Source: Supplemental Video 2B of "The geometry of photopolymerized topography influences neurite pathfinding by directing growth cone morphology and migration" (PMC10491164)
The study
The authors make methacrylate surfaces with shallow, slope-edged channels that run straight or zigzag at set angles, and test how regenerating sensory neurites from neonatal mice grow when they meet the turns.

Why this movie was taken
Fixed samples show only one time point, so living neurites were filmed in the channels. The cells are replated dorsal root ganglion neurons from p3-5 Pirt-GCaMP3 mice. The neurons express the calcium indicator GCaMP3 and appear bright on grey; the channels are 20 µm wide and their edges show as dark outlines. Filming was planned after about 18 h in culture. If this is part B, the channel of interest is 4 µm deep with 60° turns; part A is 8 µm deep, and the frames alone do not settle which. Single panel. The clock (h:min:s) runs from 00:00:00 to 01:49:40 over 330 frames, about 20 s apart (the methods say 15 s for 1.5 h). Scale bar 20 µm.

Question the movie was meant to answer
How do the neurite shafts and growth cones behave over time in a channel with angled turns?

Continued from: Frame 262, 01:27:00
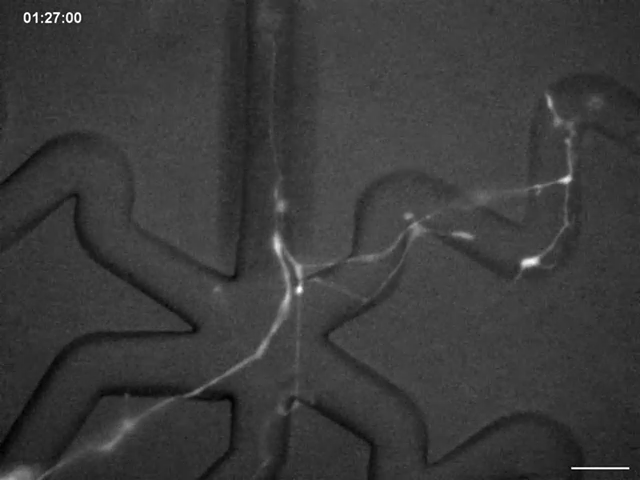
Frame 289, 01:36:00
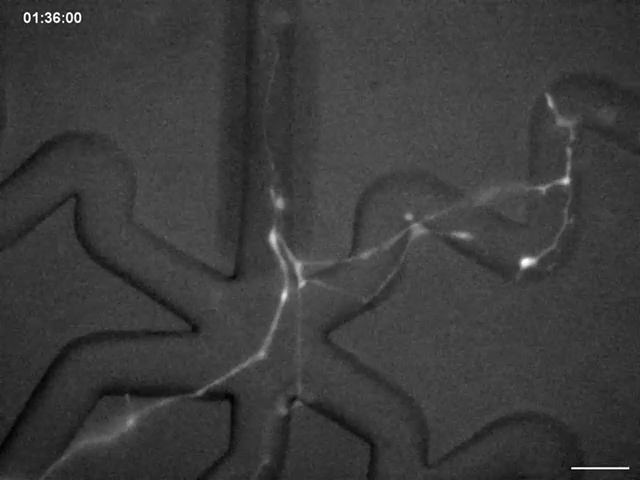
The shafts are settling into straight runs between nodes, and some earlier tension changes reverse. By about 01:31 the thick neurite's flare had condensed into a compact node, and its curve below now runs straight to the sharper kink. Cytoplasm or cargo probably gathered there while tension straightened the rest. On the raised surface, the lower part of this shaft has started to move toward the channel edge, where its side process still ends, probably anchored. The bead below the junction node was drawn back about 2 µm and largely merged with it.

In the first zigzag segment, about half of the main neurite's sag toward the inner-corner wall has been pulled out. The distal shaft still crosses the raised wedge but regained an angle at its small node, which bears a side process. The lateral contact I suggested was lost at 01:27 was therefore probably only weakened, or has re-formed. In the straight channel, the thin strand bows 2-3 µm toward the side wall, so slack is appearing there.

The outer-corner swelling has rounded up, its floor-directed projection fading to a trace, and its supporting branch has become wavier. This fits a paused growth cone withdrawing a probe; no main tip advances.

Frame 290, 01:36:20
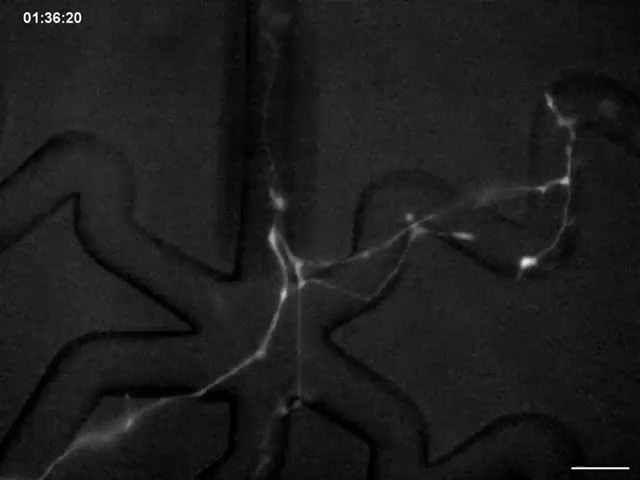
The arbor holds its layout over these 20 seconds: no main tip advances and no shaft clearly changes course. The thick neurite keeps its straight runs between the compact node, the kink and the channel edge. The distal shaft keeps its angle at the small node, so the anchors are still bearing load. The bare substrate darkens with the neurites, so the dimming does not report falling calcium.

Against the darker background, the elongated body past the first bend appears joined to the webbed inner corner by a fine process. It is therefore probably a branch still attached there, which weakens my earlier idea of a separated remnant. The thin strand into the lower channel runs straight to the channel's corner, as expected if it is held there under tension.

The outer-corner swelling stays compact with its short point toward the wall, still fitting a paused growth cone. On the raised surface, the side process is fainter, but its tip remains at the channel edge, so retraction is not shown.

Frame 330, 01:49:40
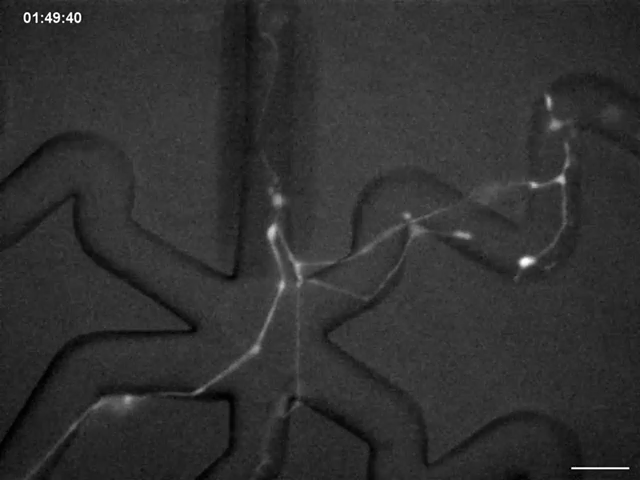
The thick neurite has been drawn sideways onto the channel edge. Between about 01:36 and 01:43 its shaft on the raised surface swung about 9 µm, fastest in the first few minutes, then crept on more slowly; it now runs along the edge and bends at the raised area's corner. The side process whose tip has stayed on this edge throughout shortened as the gap closed, so it probably worked as a contractile tether. Lateral processes on other axon shafts can attach to a neighbour and pull on it [PMC5478281]. A faint veil between shaft and edge means adhesion spreading along the edge is as likely, and pull from beyond the field is possible. The new route is more angular, so the shaft followed an edge here instead of cutting a corner.

In the first zigzag segment, the remaining sag was pulled out. The distal shaft still crosses the raised wedge, shifted another 1-2 µm from the channel edge, while the branch point and the node before it moved 2-3 µm inward. The thin strand in the straight channel bows a further 2 µm toward the side wall. The link to the farthest bright spots looks interrupted from about 01:43, though breakage is unproven since a similar fading proved to be defocus. The outer-corner swelling stays paused.

Over nearly two hours, the visible shafts reshaped far more than any tip advanced, so final shaft position need not record the tip's path.

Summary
Regenerating sensory neurites advance by growth cones, while adhesions and tension set where their shafts lie. Here the established arbor mainly reshaped, and no main tip clearly extended. The central event was distal: a shaft that hugged the second bend's inner corner until about 00:28 left the channel edge and swept up to about 13 µm across the raised wedge by 01:19, swung back about 4 µm by 01:27, and ended some 11 µm from the edge. In the first zigzag segment, the main neurite lost its arch by 00:20 and straightened to a webbed inner corner. Beside the junction it then bowed about 5 µm onto the raised surface from 00:43, returned to the channel edge around 01:06, sagged toward the opposite wall by 01:27, and straightened again by the end. From about 00:27, the thick neurite's junction bend shifted roughly 5 µm; between 01:36 and 01:43 its shaft swung about 9 µm toward a channel edge. The outer-corner swelling, probably a paused growth cone, changed shape but stayed within a few micrometres. Tension balanced by local adhesions probably explains these changes, though neither was labelled. Whole-field brightness changes prevent conclusions about calcium.

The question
The movie answers partly. For shafts it is fairly clear: they are not fixed where they were laid down. One that followed the inside of a turn reoriented across it, leaving the channel for the raised surface (00:17:20, 00:50:00, 01:19). Others shortened their paths within a channel (00:00:00 versus 00:22:20), returned to an edge (01:06:40) or moved onto one (01:36:00 versus 01:49:40). Edges guide shafts but do not pin them, since the thick neurite's crossing slid about 10 µm along its edge. For growth cones it is weak: the likely cone at an outer corner remained paused, probing without negotiating the turn, and no tip was seen making one or climbing a wall. So a shaft found outside a channel need not mean that its tip climbed out. This arbor cannot show how often cones turn, or how angle or depth matters, especially as the depth is uncertain.

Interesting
The distal shaft left the turn gradually over about 50 minutes, passed the straight line into an arch, then partly returned. Simple straightening does not explain the arch; a sideways pull or adhesion to the raised surface may. Confidence in the motion is high, in the cause low. Image paxillin and shaft height together, and cut the shaft beyond the branch point.

A side process on the thick neurite ended at the same spot on the channel edge from the first frame, lengthened as the shaft drew away, and shortened as the shaft swung there. It may be a contractile tether that repositions shafts; elsewhere, lateral processes on axon shafts can attach to neighbouring axons and pull on them [PMC5478281]. Confidence is moderate: spreading adhesion or pull from beyond the field could do this. Laser-cut the process while imaging F-actin.

The probable growth cone stayed at the outer corner for nearly two hours while its branch changed shape. The corner could trap it, or it could be a quiescent ending or varicosity. Confidence in the persistence is high, in trapping low. Track EB3 and actin, comparing corners with straight walls over longer periods.

